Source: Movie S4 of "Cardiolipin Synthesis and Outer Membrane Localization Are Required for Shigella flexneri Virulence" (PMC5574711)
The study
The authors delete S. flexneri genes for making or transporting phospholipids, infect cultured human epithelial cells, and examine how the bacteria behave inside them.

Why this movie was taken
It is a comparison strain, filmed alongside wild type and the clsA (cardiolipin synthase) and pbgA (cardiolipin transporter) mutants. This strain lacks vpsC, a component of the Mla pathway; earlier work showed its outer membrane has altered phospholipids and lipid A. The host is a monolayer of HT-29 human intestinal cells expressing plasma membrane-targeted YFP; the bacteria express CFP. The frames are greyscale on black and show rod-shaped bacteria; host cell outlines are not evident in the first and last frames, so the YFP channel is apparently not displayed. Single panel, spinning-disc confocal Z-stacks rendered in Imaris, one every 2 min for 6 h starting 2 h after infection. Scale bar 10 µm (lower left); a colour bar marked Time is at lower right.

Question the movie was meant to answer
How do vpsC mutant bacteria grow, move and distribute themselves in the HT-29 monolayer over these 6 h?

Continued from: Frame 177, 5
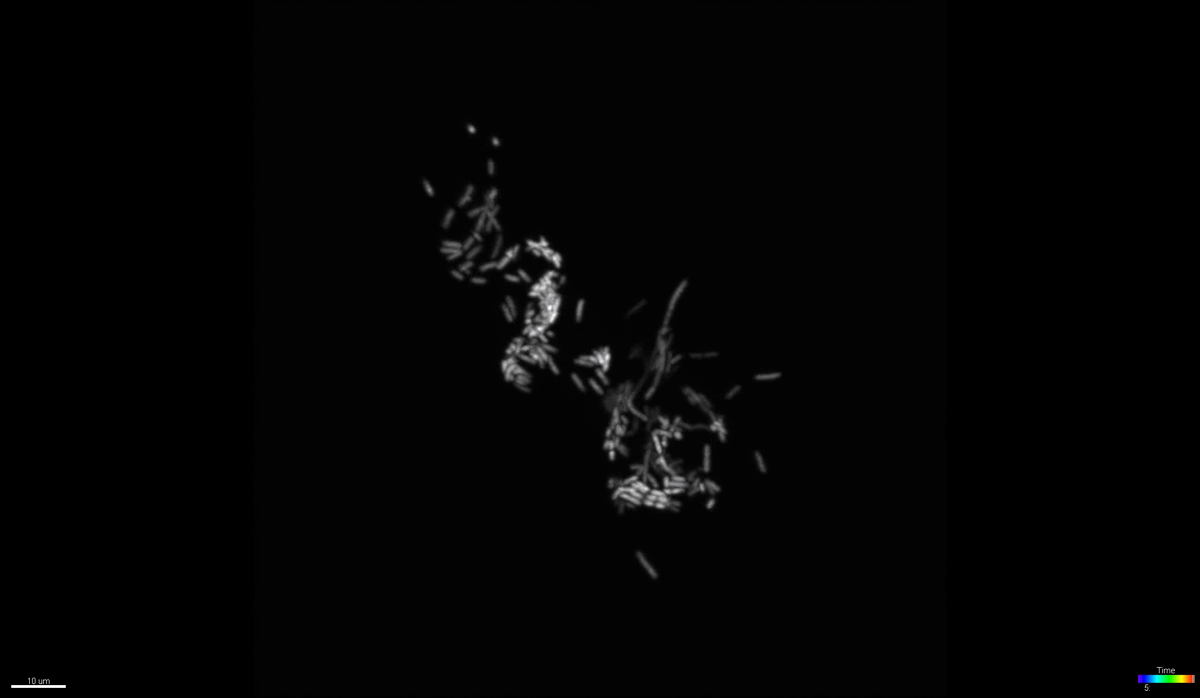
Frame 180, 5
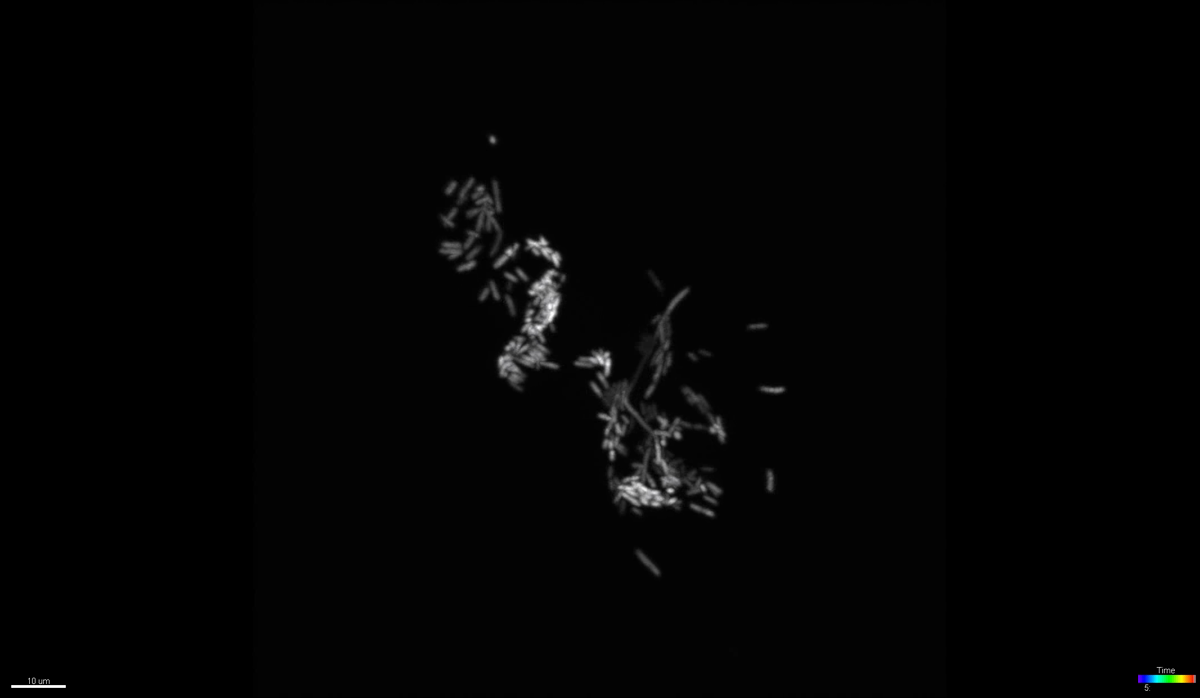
The vpsC mutants are still moving and turning near the end of the 6 h, but the upper family is drawing its scouts back while one flank disperses. Within about 6 min, two rods rejoined that family. One of the two leading cells vanished, reappeared as a rod and vanished again, suggesting it left the imaged depth. The other stayed as a dot, so only one bacterium now clearly holds the tip.

A lower-group rod apparently ran some 13 µm past the edge and was back within about 2 min. On the flank, a rod travelled about 10 µm, tilted, then lay flat and stayed out. Such speeds fit actin-based motility, and reversal suggests turning or a retracting protrusion.

The dim streak's lower piece straightened, so a jointed thread of about 30 µm is traceable. Occasional failed septation remains plausible, although end-to-end cells are not excluded. Upper packed bundles persist, while the lower stack has become less orderly. From six founders to probably 140 or so, most rods divided without VpsC.

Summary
*Shigella flexneri* lacking VpsC divided and travelled inside the HT-29 monolayer throughout the movie. From other work, IcsA at one bacterial pole builds actin tails that push cytosolic bacteria into protrusions, which neighbouring cells engulf. Actin and host membranes are not shown here, so the tails and transfers are inferred.

The clock counts hours, starting 2 h after infection. At clock 0, about six short rods occupied some 15 µm and soon rearranged. Numbers doubled in roughly 45 min, from eleven to about twenty around clock 1. About 35 rods spanned 60 µm at clock 2, and perhaps 90–120 spanned 74–82 µm at clock 4. By late clock 5, probably 140 or so spanned nearly 90 µm, hidden rods in bundles making this approximate. The apparent slowing could be real, or reflect overlap and bacteria leaving the imaged depth; the wild-type movie also slows, though less.

Spread was intermittent: scouts ran 5–13 µm in 2 min, often returned, and sometimes stayed near sites where rods divided. Other siblings remained packed in bundles.

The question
The movie answers this partly. It clearly shows that the mutants grow and move: they increased by more than four doublings, and rods shift too fast for growth alone. They distribute unevenly, as roaming scouts, small families and dense bundles within a lengthening focus. The companion movies give scale. The wild-type focus also ends near 90 µm, while the pbgA bacteria stay packed and their focus grows only from about 26 to 37 µm. Loss of VpsC therefore does not abolish division or motility.

Spread between host cells is probable, because a focus nearly 90 µm long exceeds a typical epithelial cell, but no individual transfer is proven. Outposts here lasted tens of minutes, whereas wild-type bacteria in HT-29 cells spend about an hour in protrusions and vacuoles before release (PMC4236203). Earlier work found vpsC mutants defective in plaque formation (PMC4786538), so one lively focus cannot show that spread is normal; replicate foci with membranes displayed are needed.

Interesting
1. Motile and packed siblings coexist. Bundles formed, loosened and re-formed, prominently at clock 5. Dense stacks beside scattered rods also appear in the wild-type movie, so this need not come from losing VpsC. IcsA or actin recruitment may vary between bacteria, or some may be trapped. I am confident of the pattern, not the cause. Imaging IcsA, F-actin and a vacuole marker while tracking lineages would test it.

2. A dim rod between the groups grew from about 6.5 to 13 µm in some 40 min during clock 3 without separating, then bent, shed an outer piece and joined longer threads that persist to the end. Delayed septation in this lineage is likely, with moderate confidence; the later 30 µm thread may be several cells. Late wild-type frames show only shorter rods, while filaments are common in the clsA movie. Membrane and FtsZ labelling, with complemented controls and more foci, would test any link to VpsC.

3. A round, textured ball about 5 µm wide formed during clock 4, shifted as a unit, then lost its outline late in clock 5. It could be bacteria held in a vacuole, or upright siblings packed together. Vacuolar confinement is only a guess. YFP-membrane imaging, galectin-3 as a vacuole-rupture reporter, and correlative electron microscopy would test it.

